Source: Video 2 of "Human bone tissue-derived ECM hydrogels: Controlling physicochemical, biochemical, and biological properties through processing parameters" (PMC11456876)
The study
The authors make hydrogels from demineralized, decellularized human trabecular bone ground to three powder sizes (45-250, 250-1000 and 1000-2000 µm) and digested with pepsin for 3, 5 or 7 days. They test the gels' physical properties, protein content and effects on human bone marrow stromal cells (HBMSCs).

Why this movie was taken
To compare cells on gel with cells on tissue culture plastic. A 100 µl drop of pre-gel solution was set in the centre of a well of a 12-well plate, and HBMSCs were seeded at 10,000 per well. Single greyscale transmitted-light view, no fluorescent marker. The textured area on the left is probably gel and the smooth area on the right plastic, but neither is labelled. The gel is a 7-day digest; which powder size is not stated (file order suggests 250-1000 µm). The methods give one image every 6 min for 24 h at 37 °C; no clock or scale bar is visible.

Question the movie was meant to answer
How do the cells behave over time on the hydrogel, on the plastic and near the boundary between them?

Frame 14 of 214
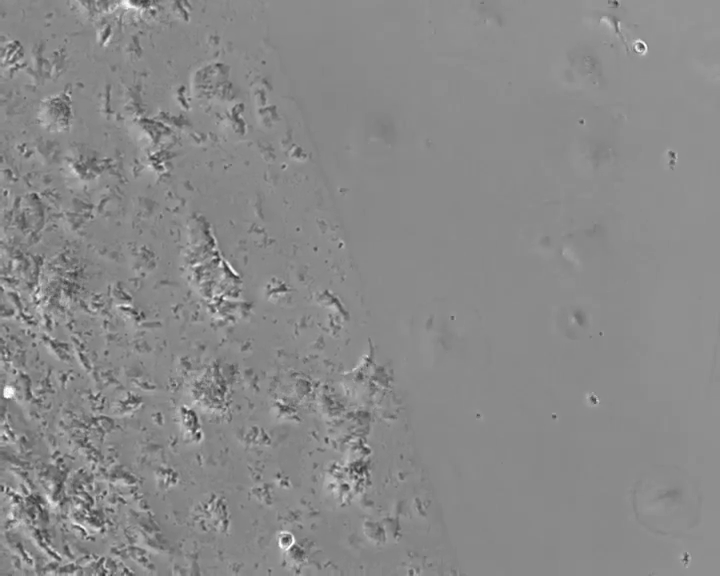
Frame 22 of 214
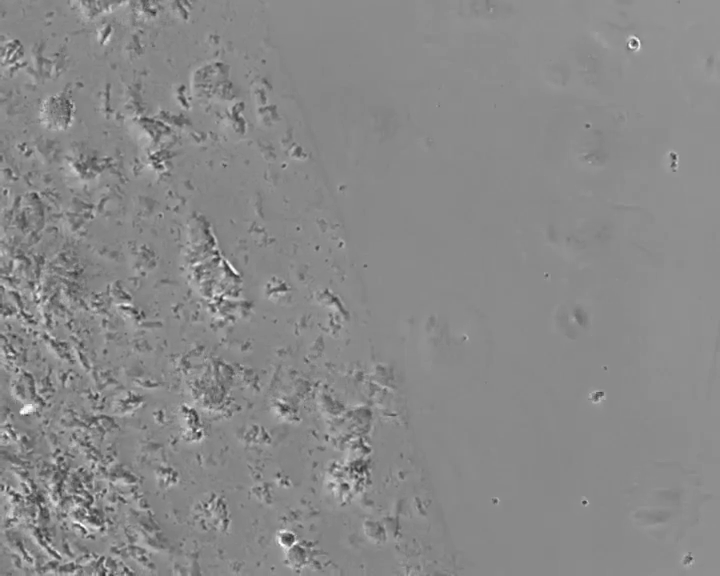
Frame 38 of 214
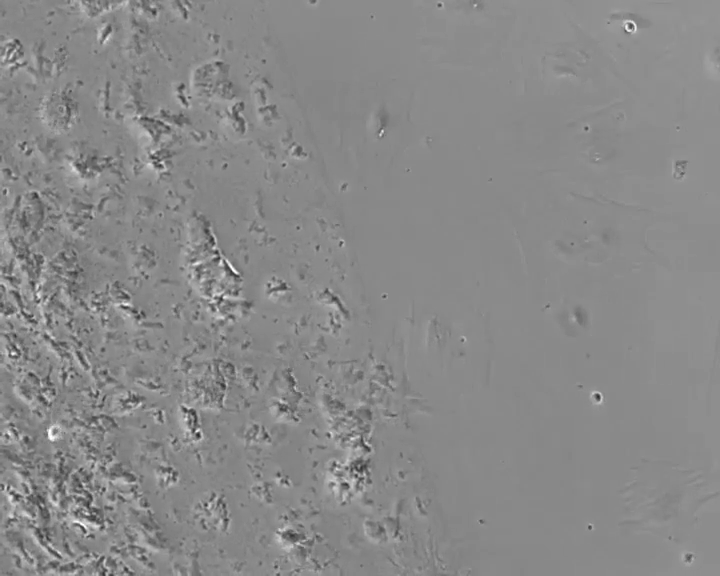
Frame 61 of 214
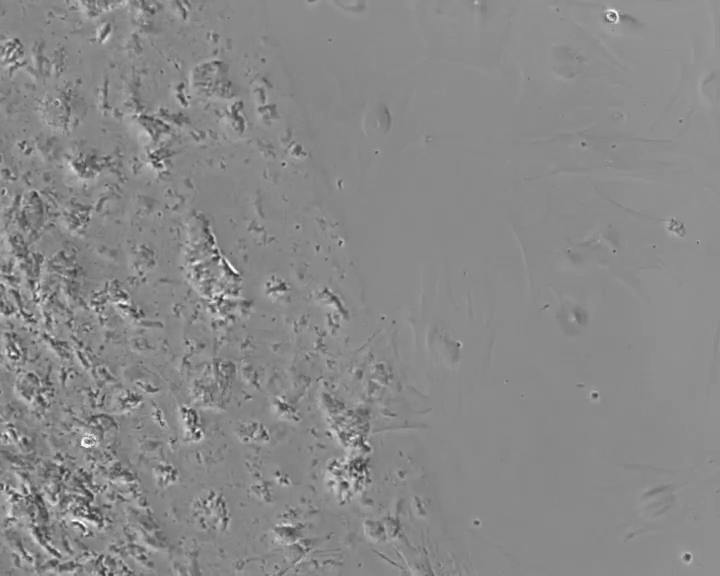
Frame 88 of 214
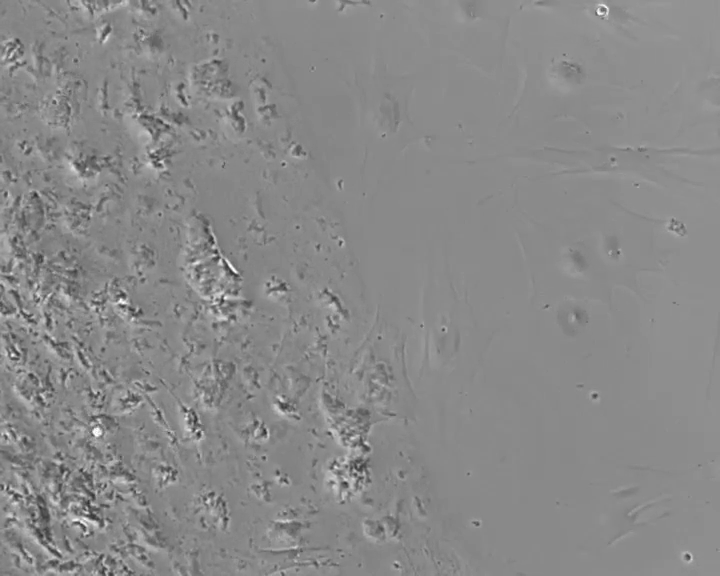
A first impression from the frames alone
A cell-like body blebs for about 20 h without spreading, and advances over the gel before stalling. Seen: the body enters around frame 13, changes lobes in nearly every sampled frame, and moves mostly inward and down until about frame 119-128. It then stays within a small area and backs up slightly to frame 214. Nearby matrix clumps keep their positions, so stage drift does not explain the path. The notes call it an unhealthy blebbing cell. Known: apoptotic blebbing usually ends far sooner, with fragmentation or lysis, and bleb-driven amoeboid movement exists in weakly adherent cells. Inference: it may be a living cell in a non-adherent, amoeboid-like state, or a contaminating blood-lineage cell such as a macrophage. A dying cell or clump pushed by convection or by hidden neighbours remains possible.

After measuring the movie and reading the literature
A small rounded cell that never settles down
One small round body kept changing shape on the gel for about 20 hours without flattening and crossed part of it in bursts; two bodies in a companion movie also stayed rounded to the end, but none of the other five bodies tracked made the same steady advance.

What could not be tested comes first. Nothing here shows that the body is alive, what cell it is, or that it moves itself. The one available stand-in for bleb-led movement, whether its long axis predicts its next step, was negative, and its direction over four-frame steps was almost random.

What is seen is clear. Most cells in the sampled stills flatten. One small bright body on the gel enters at the left edge in frame 13 and is still rounded and changing shape at frame 214, about 20 h later at the stated interval. Grey levels in its box change by 15-20 each frame to the end, against about 1 in plain gel. It travels at most 149 px from its start and ends 124 px away, while nearby landmarks move under 3 px. The advance is two bursts, frames 14-60 and 90-100. It stalls from about frame 100, backs up some 23 px, then goes nowhere. The first reader was right about the event and somewhat late on the stall.

Six bodies were tracked in three movies. Three of six remained unspread to the last frame: this one and two in a companion movie. Only one of six, this one, showed a growing advance; the rest jittered or wandered. Compact bodies also occur on plastic, so the gel is not needed for failure to spread. I did not count every cell, and an earlier claim that the non-spreaders are smaller is withdrawn, because similar small cells in one movie appear to have spread.

The likeliest account, about 60%, is a living but weakly attached cell, more probably stromal than blood-lineage; human cultures at third passage were nearly free of blood cells in one report. The serious rival, about 30%, is a slowly failing cell dragged or rocked by neighbours. Stromal cell edges lie beneath its stall, and one comparable body shrank and vanished from its place. Lack of lysis over 20 h argues against ordinary apoptosis, but the available comparison, T cells over 4 h, is distant. Short-lag steps do not follow the other loose body; inert debris was not tracked.

The paper's text passages and Fig. 8 mention spreading and migration toward gel, not this. Blebbing before attachment is the nearest printed result; only the long duration in this setting is added. The finding is real but modest: a new case of a known kind. A viability dye, CD45 and CD90 labels, and faster frames would settle it.

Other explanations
1. Dying or slowly failing unattached cell, dragged or rocked by stromal cells or local flow: about 0.30. For: never spreads; negative axis test; nearly random direction; other1 B shrinks by frames 130-147 and is gone from its place by 165; other3 B is two-lobed at 214, division or fragmentation undecidable. Against: this body shows no fragmentation or lysis in 20 h; apoptotic T cells were filmed blebbing over 4 h, a different cell and trigger, so this is weak.
2. Blood-lineage cell: 0.20, inside the best explanation. For: the passages read describe perfusion, filtration and monolayer expansion without marker sorting. Against: human marrow cultures at third passage had under 5% CD45/CD11b. Size does not settle it: see tried_and_rejected.
3. Clump or debris carried by convection, or drift/focus: about 0.07. Against: landmarks under 3 px and short-lag correlations; inert debris was not tracked.
4. Compression or tracking artefact: about 0.03; the body is visible by eye in the sampled frames.

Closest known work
Nearest opened: PMC6414319 (passages). Freshly plated human embryonic stem cells bleb before attaching; dynamic and apoptotic blebbing differ in timing and retraction. Same: rounded cells before or without attachment. Differs: 0-4 h, pluripotent cells, video-rate blebs. What is left as new: only the 20 h duration in one marrow-culture body on bone gel, plus two in a companion movie.
PMC9337749 (passages): review; low adhesion is common to amoeboid migration, but some blebbing cells cannot move on 2D substrates. Mechanism candidate and a caution.
PMC10778383 (passages): some cells of a culture bleb, others not; tumour and stem cells can turn amoeboid. Differs: HT1080, induced.
PMC8368722 (passages): blood-lineage cells in mouse marrow stromal cultures; its abstract contrasts human cultures.
PMC4089277 (passages): human cultures at third passage nearly free of blood-lineage markers; counts against contamination.
PMC6288192 (passages): apoptotic Jurkat blebbing over 4 h. Differs: cell type, induction.
PMC13511627 (search result only, a check, not opened): small motile telocyte-like cells in rat liver culture.

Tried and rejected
Measurements against the reading: axis test negative in this body at both lags; across six bodies, p below 0.05 in 2 of 6 at lag 1 (small round body on plastic 0.04, other1 A 0.0002) and 3 of 6 at lag 2 (those two, and other3 B p 0.009 with n 13). Twelve uncorrected tests; only other1 A lag 1 survives a twelvefold correction, and shape-driven centroid jitter could produce it. Direction persistence 0.07 here, -0.26 to 0.27 elsewhere; exponents below 1 in 5 of 6. Lag-8 x-correlation 0.48, overlapping windows, one pair.
Size as an identity clue: withdrawn. Three non-spreaders on plastic were 21-23 px at frame 2, but in other3 three further objects were 21.0-22.6 px, and at least some of these appear to have spread, so small size does not separate the classes. The gel-body size is unreliable on texture. My first submission overstated this and omitted the other3 B lag-2 result.
Stage drift and repeated frames: rejected. Gel-specific state: rejected, compact bodies on plastic. Other1 A's track may be unreliable near frame 150 as it meets other cells.

